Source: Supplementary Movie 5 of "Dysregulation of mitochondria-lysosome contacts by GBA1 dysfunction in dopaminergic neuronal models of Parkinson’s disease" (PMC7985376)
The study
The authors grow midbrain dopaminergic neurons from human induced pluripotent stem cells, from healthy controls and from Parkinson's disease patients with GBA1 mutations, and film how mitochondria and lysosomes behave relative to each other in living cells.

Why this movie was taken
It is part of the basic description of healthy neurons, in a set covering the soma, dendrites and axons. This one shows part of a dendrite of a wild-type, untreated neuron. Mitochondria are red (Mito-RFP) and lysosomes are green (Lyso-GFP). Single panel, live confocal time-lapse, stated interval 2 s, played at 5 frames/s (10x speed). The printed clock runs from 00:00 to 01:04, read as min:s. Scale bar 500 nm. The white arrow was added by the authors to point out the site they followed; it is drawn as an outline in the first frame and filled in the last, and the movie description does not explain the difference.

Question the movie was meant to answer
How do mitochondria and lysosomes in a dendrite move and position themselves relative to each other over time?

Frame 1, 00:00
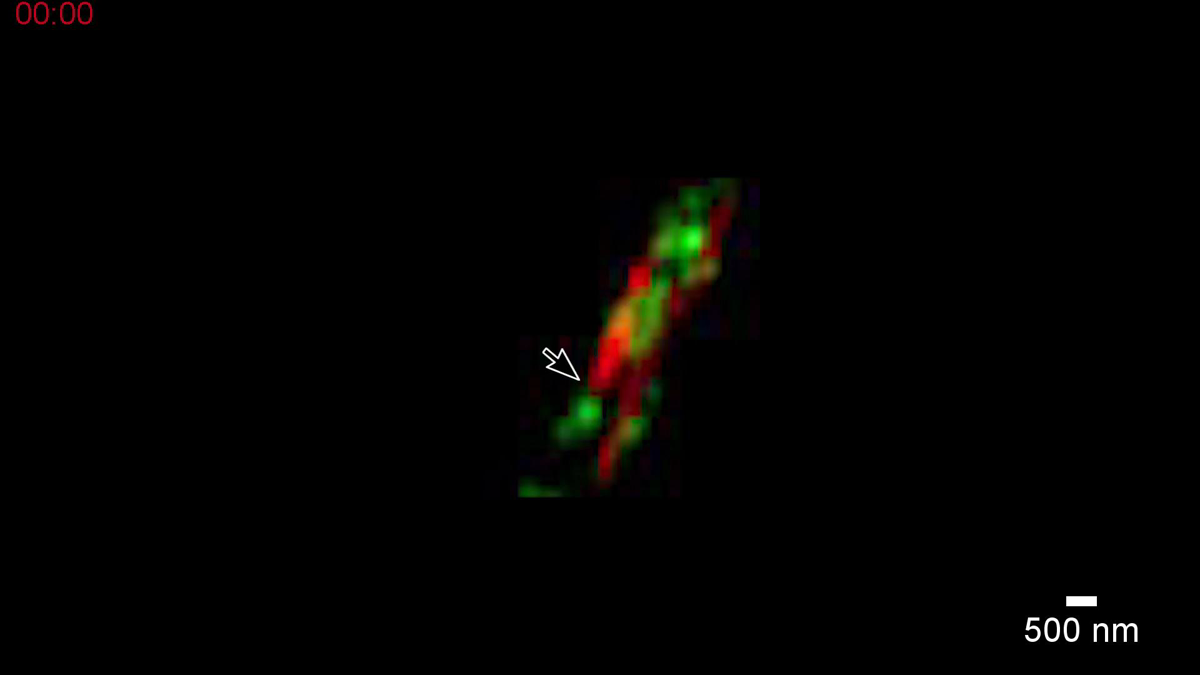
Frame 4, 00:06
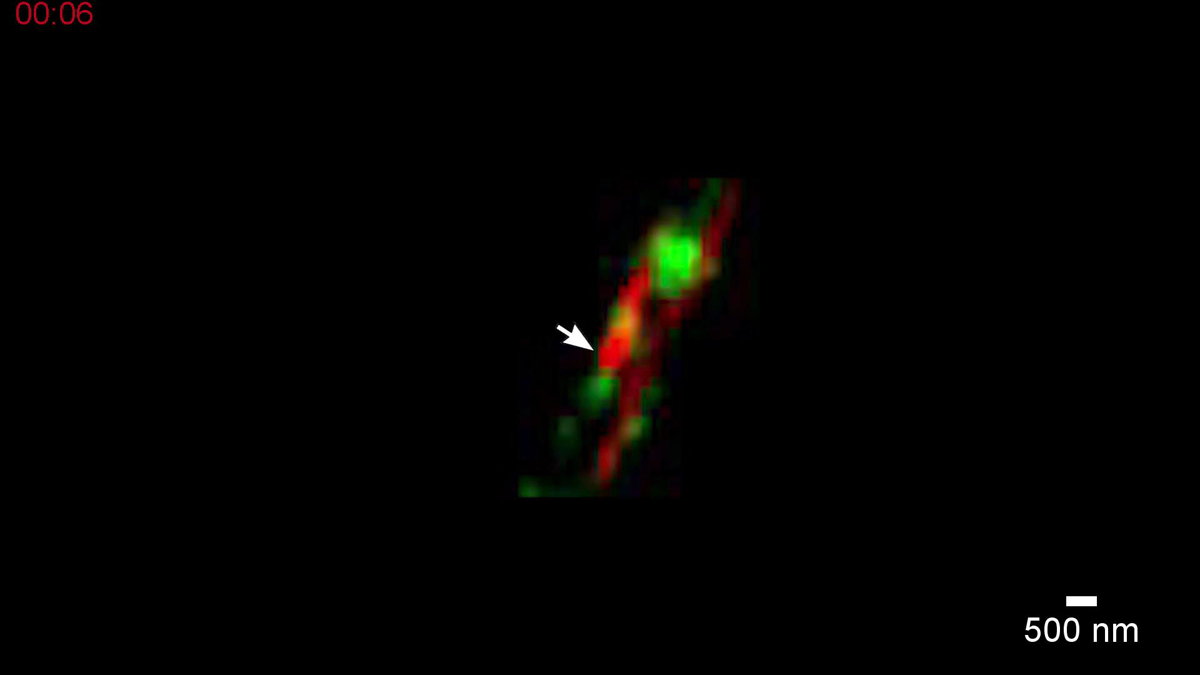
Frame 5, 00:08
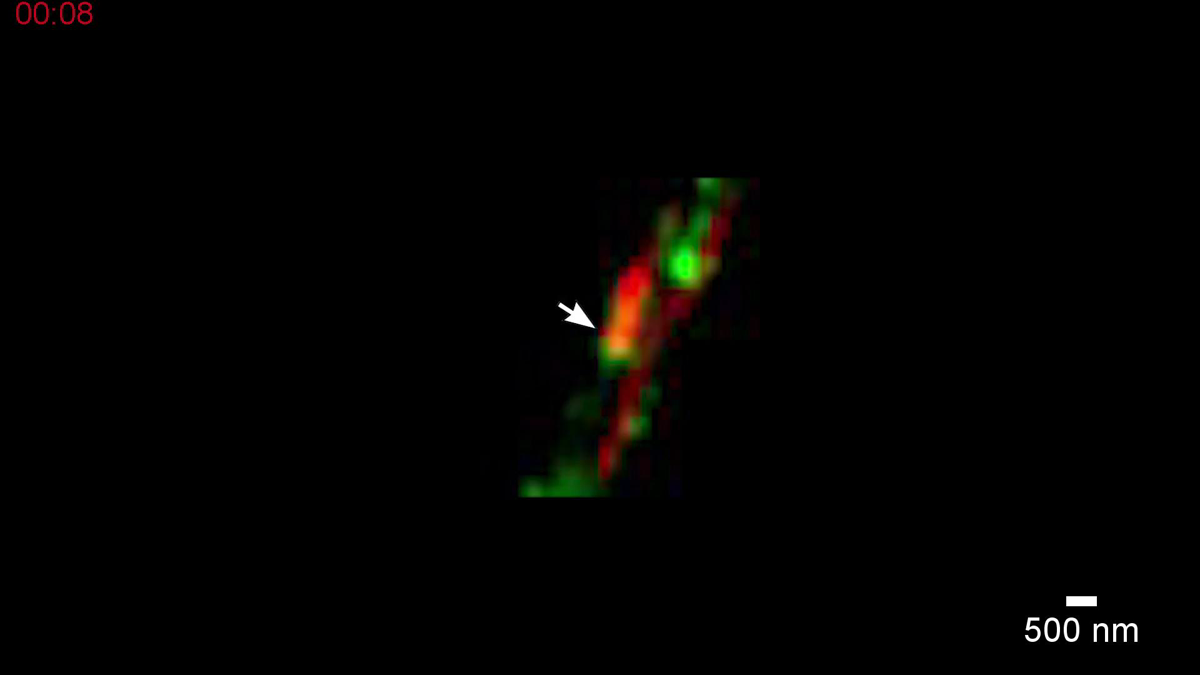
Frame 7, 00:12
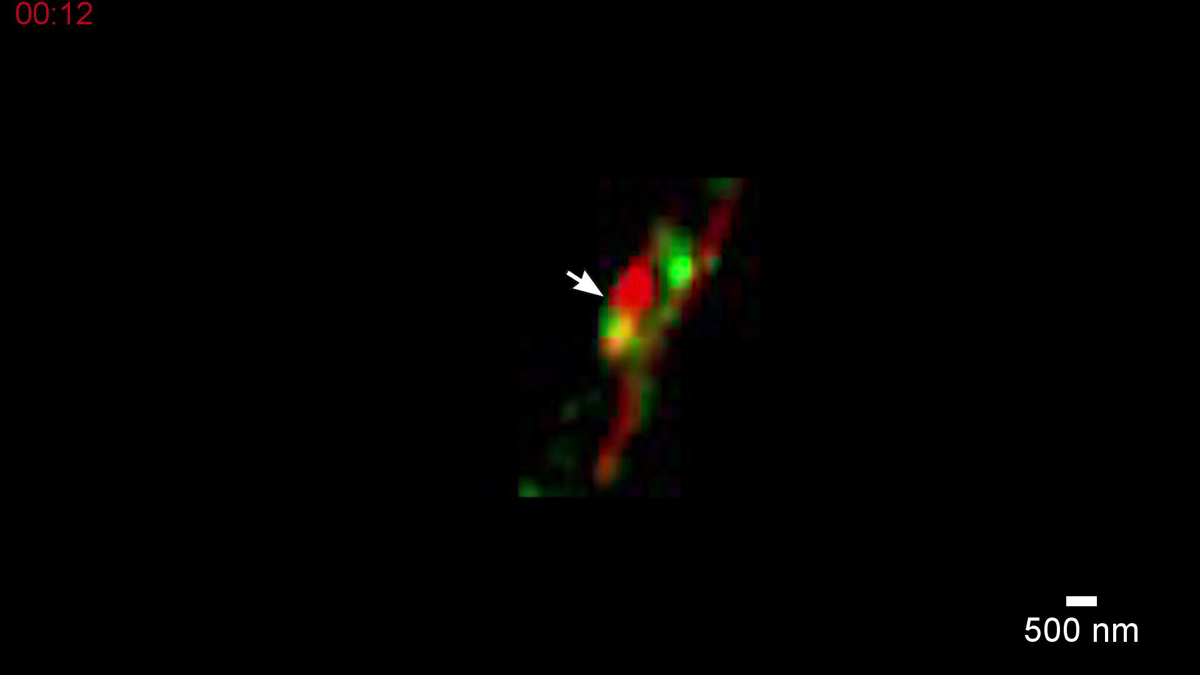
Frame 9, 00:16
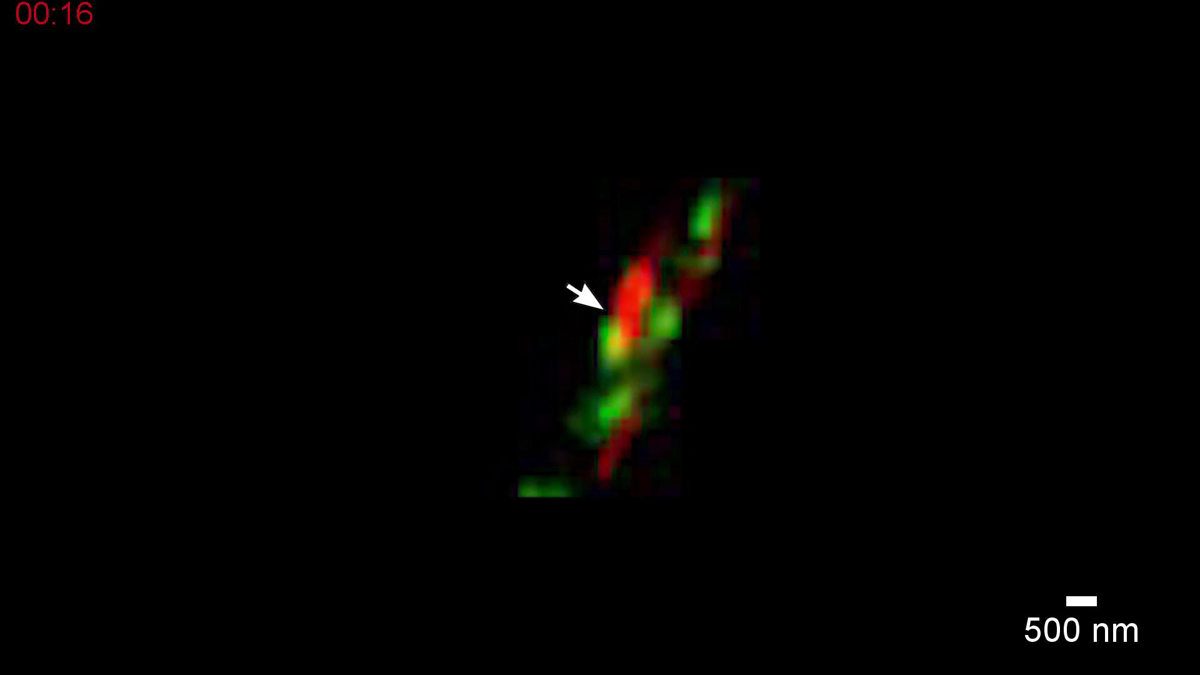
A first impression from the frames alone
A small mixed-signal spot stays on the parallel chain: a second lasting pairing the notes miss. Seen: a small spot of lysosomal or mixed signal lies at nearly the same place on the outer edge of the parallel chain in many frames from 00:00 to about 00:38. It is clear at 00:06, 00:18-00:22 and 00:38, when larger lysosomes have cleared. It is harder to separate later, but a faint spot is there again near 01:04. Inference: if it is one small lysosome, or lysosomal membrane on the mitochondrion, it lasts about as long as the marked pair and sits on a side, not at the marked tip. That would weaken the summary's view that only the tip pairing persists. A fixed pause site visited by different vesicles, or channel bleed-through, could also explain it.

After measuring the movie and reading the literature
A second lysosome-like spot stays beside another mitochondrion
In one film of one human nerve-cell dendrite, a faint green (lysosome-label) spot that the authors did not mark stays on the side of a second mitochondrion for about a minute; it is probably an ordinary small parked lysosome, although the film cannot prove that it is a lysosome or that it touches the mitochondrion.

What cannot be tested comes first: there are no separate raw channels or single-label controls, and the spot is about two native pixels wide. Whether it is a lysosome, and whether it touches the mitochondrion, stays open.

What is seen is solid. In this one dendrite, a green maximum recurs at one place on the outer edge of the parallel mitochondrial chain in 28 of 31 unique frames. Shuffling peak positions along the dendrite never gave more than 15. The scatter is about 45 nm, under a native pixel. The flank is green there in 31 of 31 frames, and in at most one at three places further up the same edge; the excess remains in all ten frames with the dimmest surroundings. A kymograph shows an unbroken band while brighter lysosomes pass. The spot therefore lasts the whole film, not only to 00:38. Green/red is about 1 there, against 0.01-0.5 on the chain nearby, so mitochondrial bleed-through does not explain it. Luma peaks there too, and Fig. 2a shows it unmarked at 0 to 70 s.

Three measurements weaken a simple lysosome reading. The flank signal rises with nearby lysosome brightness (r 0.37-0.47), so part is spill-over. It fades to 0.61, faster than chain red (0.75) or total green (0.87). It is whiter than matched pixels (blue 20.7, median elsewhere 9.8), though inside their 95% range. An autofluorescent granule is thus a real rival. I still favour a small parked Lyso-GFP structure, at 58%, and a true tether at 30%. In the 73 s panel, absent from the movie, the only similar spot lies two to three native pixels away, a hint of motion if it is the same object.

The finding does not contradict the paper. The authors show the tip pair as an example, and do not claim that it alone persists. Their counts take in every contact over 20 s, dendritic contacts average 82 s, and Fig. 1 and Supplementary Fig. 3 show side-on contacts. A review gives 60 s on average, up to 13 min. Replication is lacking: 0 of 3 other movies, all tightly cropped. Frames 1-3 are one image, and figure times disagree with the movie clock, so durations are approximate.

Verdict: a real, lasting, unmarked spot in one movie; a second lasting neighbour, not a proven contact; known biology.

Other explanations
1) Immobile non-lysosomal signal (autofluorescent granule, adherent particle, MAP2-GFP accumulation; the Methods used MAP2-GFP live): ~22%. For: sub-pixel immobility; blue at the upper end of matched pixels, and fading different from the labels. Against: blue 20.7 is still inside the 95% range and compression mixes colours; lies exactly on the dendrite; at 73 s in Fig. 2a (a panel not in the movie) the only similar olive spot is ~2-3 native pixels away, which a fixed speck would not do, if it is the same object.
2) Pause site visited by successive vesicles: ~14%. For: lysosomes pass at this level, and flank contrast rises with nearby brightness, r 0.37-0.47. Against: contrast stays positive in all 10 quietest frames.
3) Compression artefact: ~4%. For: the spot lies centrally in a 16x16 block and colour is blocky in frames 9-10. Against: luma peak in 28/31 frames, no 8/16-px edge periodicity; seen in Fig. 2a.
4) Red-to-green bleed-through: ~2%; green/red ratio contradicts it. Detector hot pixel: disfavoured, since the microscope is a point-scanning confocal (established knowledge).

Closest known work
PMC7985376 (source, opened; nearest): dendritic mitochondria-lysosome contacts lasting >20 s, mean minimum 82 s, less motile, including side contacts. Same: a lysosome-marked spot parked at a dendritic mitochondrion for about a minute. Left as new: only that this particular unmarked, dimmer spot exists beside the arrowed pair.
PMC11772484 (review, passages opened): contacts average 60 s, up to 13 min; lysosomes at the mitochondrial midzone in axons and dendrites (citing Fenton 2024, not opened).
PMC5670236 (abstract opening only): long-term SIM of lysosome-mitochondrion interactions.
PMC9437119, PMC8429648 (abstract openings only): lysosomal untethering; three-way contacts.
PMC6209448: tried, not in the open collection.

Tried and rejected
First LoG script was wrong (zero sigma along time) and missed even the arrowed lysosome; discarded, rerun per frame. Whole-image red registration followed the moving arrowed mitochondrion, so it is not a drift measure; chain registration gave transverse shifts of 0.6 px or less. First scan of movie 6 counted drawn outlines; repeated with green minus blue. First blue-tint comparison included grey arrow pixels; redone without them, and it went against my earlier statement that the tint is simply usual for such pixels. Whether the spot follows mitochondrial motion is untestable, as the chain hardly moves (ridge SD 1.4-2.1 px).

